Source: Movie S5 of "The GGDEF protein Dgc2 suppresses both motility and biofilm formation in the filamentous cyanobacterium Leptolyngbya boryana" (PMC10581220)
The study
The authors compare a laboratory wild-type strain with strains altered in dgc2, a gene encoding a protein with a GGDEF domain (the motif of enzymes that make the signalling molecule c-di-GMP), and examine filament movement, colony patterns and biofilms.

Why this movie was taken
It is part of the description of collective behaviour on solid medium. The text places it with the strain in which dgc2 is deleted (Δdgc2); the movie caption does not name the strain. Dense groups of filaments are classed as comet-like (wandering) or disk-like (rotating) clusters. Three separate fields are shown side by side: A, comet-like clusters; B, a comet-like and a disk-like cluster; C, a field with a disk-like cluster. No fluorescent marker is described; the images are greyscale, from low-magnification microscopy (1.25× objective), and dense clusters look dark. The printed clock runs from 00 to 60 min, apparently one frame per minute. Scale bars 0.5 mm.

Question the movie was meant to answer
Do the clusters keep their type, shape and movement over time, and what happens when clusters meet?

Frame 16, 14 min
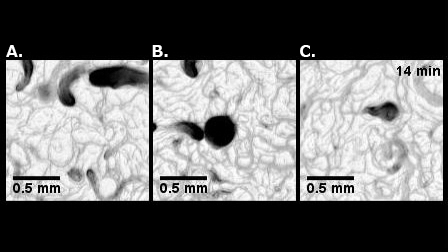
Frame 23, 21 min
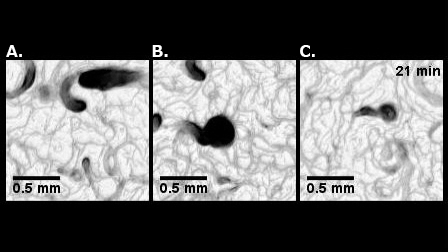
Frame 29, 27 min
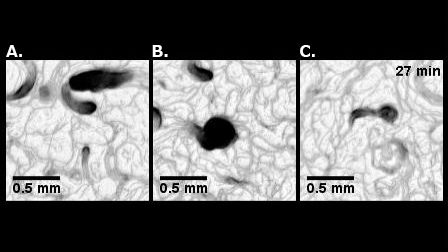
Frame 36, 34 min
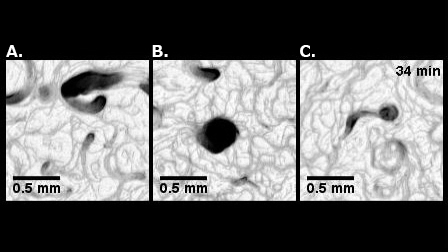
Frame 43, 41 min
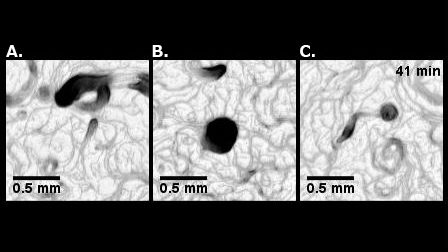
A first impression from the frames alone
Dense body appears at the field's edge twice on the same path, about 34 min apart: possibly one tightly orbiting comet. Frames: a dense body enters at about 14 min, slides along the edge toward the top of the field and is gone by about 35 min. At about 46-48 min a similar body appears in the same place and repeats the path. The notes treat these as two bodies. Inference: one comet circling just outside the field would also explain it, and its direction (near side moving up) fits a counterclockwise orbit. At about 16 µm/min, a 34 min period implies a circle of roughly 0.55 mm circumference and 0.09 mm radius. That would be a state between comet and disk: a single head circling its own track. The alternative is a queue of separate comets on one trail.

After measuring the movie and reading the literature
One comet circles just outside the field edge
The dark body that appears twice, 34 minutes apart, at the edge of the picture is one small group of gliding filaments going round and round a circle about 0.16 mm wide, a behaviour already known for these clusters.

Tests that could not be run come first: no trail is stained, so the cause of the circling is untested; single filaments are not resolved; and no non-motile control was examined.

At the left edge of field B a dense body slides upward twice. It is present in frames 15-36, absent in 37-48 and back from 49, so entries are 34 min apart. The second pass is about 40 um higher, so the path is similar rather than identical, and the clip is not repeated. The first reader proposed one comet circling outside the crop, or a queue of comets.

The uncropped recording decides this. Nine of nine frames tested match Movie S3B at one position. There a single small comet circles across the crop line and can be followed without a break through both appearances. One lap takes 33.6 min over 527 um, radius 82 um, counterclockwise. The reader's predictions were close. No other dark head was detected at the ring from 497 to 612 min.

The comet arrives from the right, curls at about 475 min and makes roughly four laps. It stalls at about 612-640 min. Dark material then circulates clockwise on the same ring until it opens at about 700-720 min. The change of sign holds for two choices of centre. Whether the same filaments reverse is inference. Against a simple reversal, the tracker jumps at the handover and about 40% of the excess darkness disappears between 640 and 650 min.

Orbiting comets are not unique: two more in S3B were checked by eye and one in S6. Of the two orbiters whose end was examined, one changed direction and one split while still counterclockwise. No frequency, strain or handedness claim is made.

The finding is real and correctly interpreted, but ordinary in kind. The paper describes small circular orbits in other clusters and self-tracking as the route to disks; this comet sits unremarked at the edge of Fig. S6D. Fig. S9 shows how other disks break up. The nearest opened work, on Pseudanabaena (PMC8365994), describes comets entering a self-following orbit. The source also reports a counterclockwise disk turning clockwise and collapsing. What is left as new is one measured orbit that never became a disk and changed direction before dispersing. A higher-magnification film of an orbiting comet with stained trails would test both the trail-following and the reversal.

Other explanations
(1) Queue of separate comets on one trail, 0.01: predicts the first leaving and another arriving; excluded for these two passes by the unbroken track and zero other heads detected. (2) Ordinary disk grazing the edge, 0.01: a disk is filled and stays put; here a discrete head moves through all angles round a paler centre. Against a sharp split, the ring is small and the middle grey, so it is close to a loose small disk. (3) Repeated frames, under 0.01: pass 2 is displaced, the central disk changes shape and the uncropped clock advances. (4) For the CW phase only: sparse filaments from elsewhere entering the old ring, 0.3; no dense comet arrives, but single filaments are not resolved at about 16 um/px and the darkness drop leaves room for it.

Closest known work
Nearest: PMC8365994 (opened, passages), Pseudanabaena NIES-4403: comets enter a 'self-following orbit' and become rotating disks (Fig. 4a, Movies S6, S13). Same: a comet closing on its own circular track. Differs: there the orbit matures into a lasting disk, with little handedness and few reversals in dense clusters; here it stays a comet for about four laps and disperses. PMC10581220 (opened, source): circular orbits in other clusters, and CCW-to-CW change before collapse in a disk. PMC5072692 (abstract only): Paenibacillus moving colonies spiral into static round colonies. PMC12956854 (abstract only): chiral gliding of single Lyngbya filaments. Left as new: one measured orbit that ends without becoming a disk, with a change of direction.

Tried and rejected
Queue of comets: rejected by uncropped tracking. Tracker's 0.81 'turn' at 617-641 min: not a lap (radius 23 um, 5 um/min, a stalled head). Automatic circling counts: not used for strain or direction, because tracks fragment, may include small disks, and panel D scored 0 although circulating arcs are visible there. Kymograph at B 968 was off-centre because that orbit drifts; judged by montage. In the rotation test one early block (480-504 min) was centre-sensitive: 8.3 or 2.1 deg/min; still CCW, but its rate is not used.

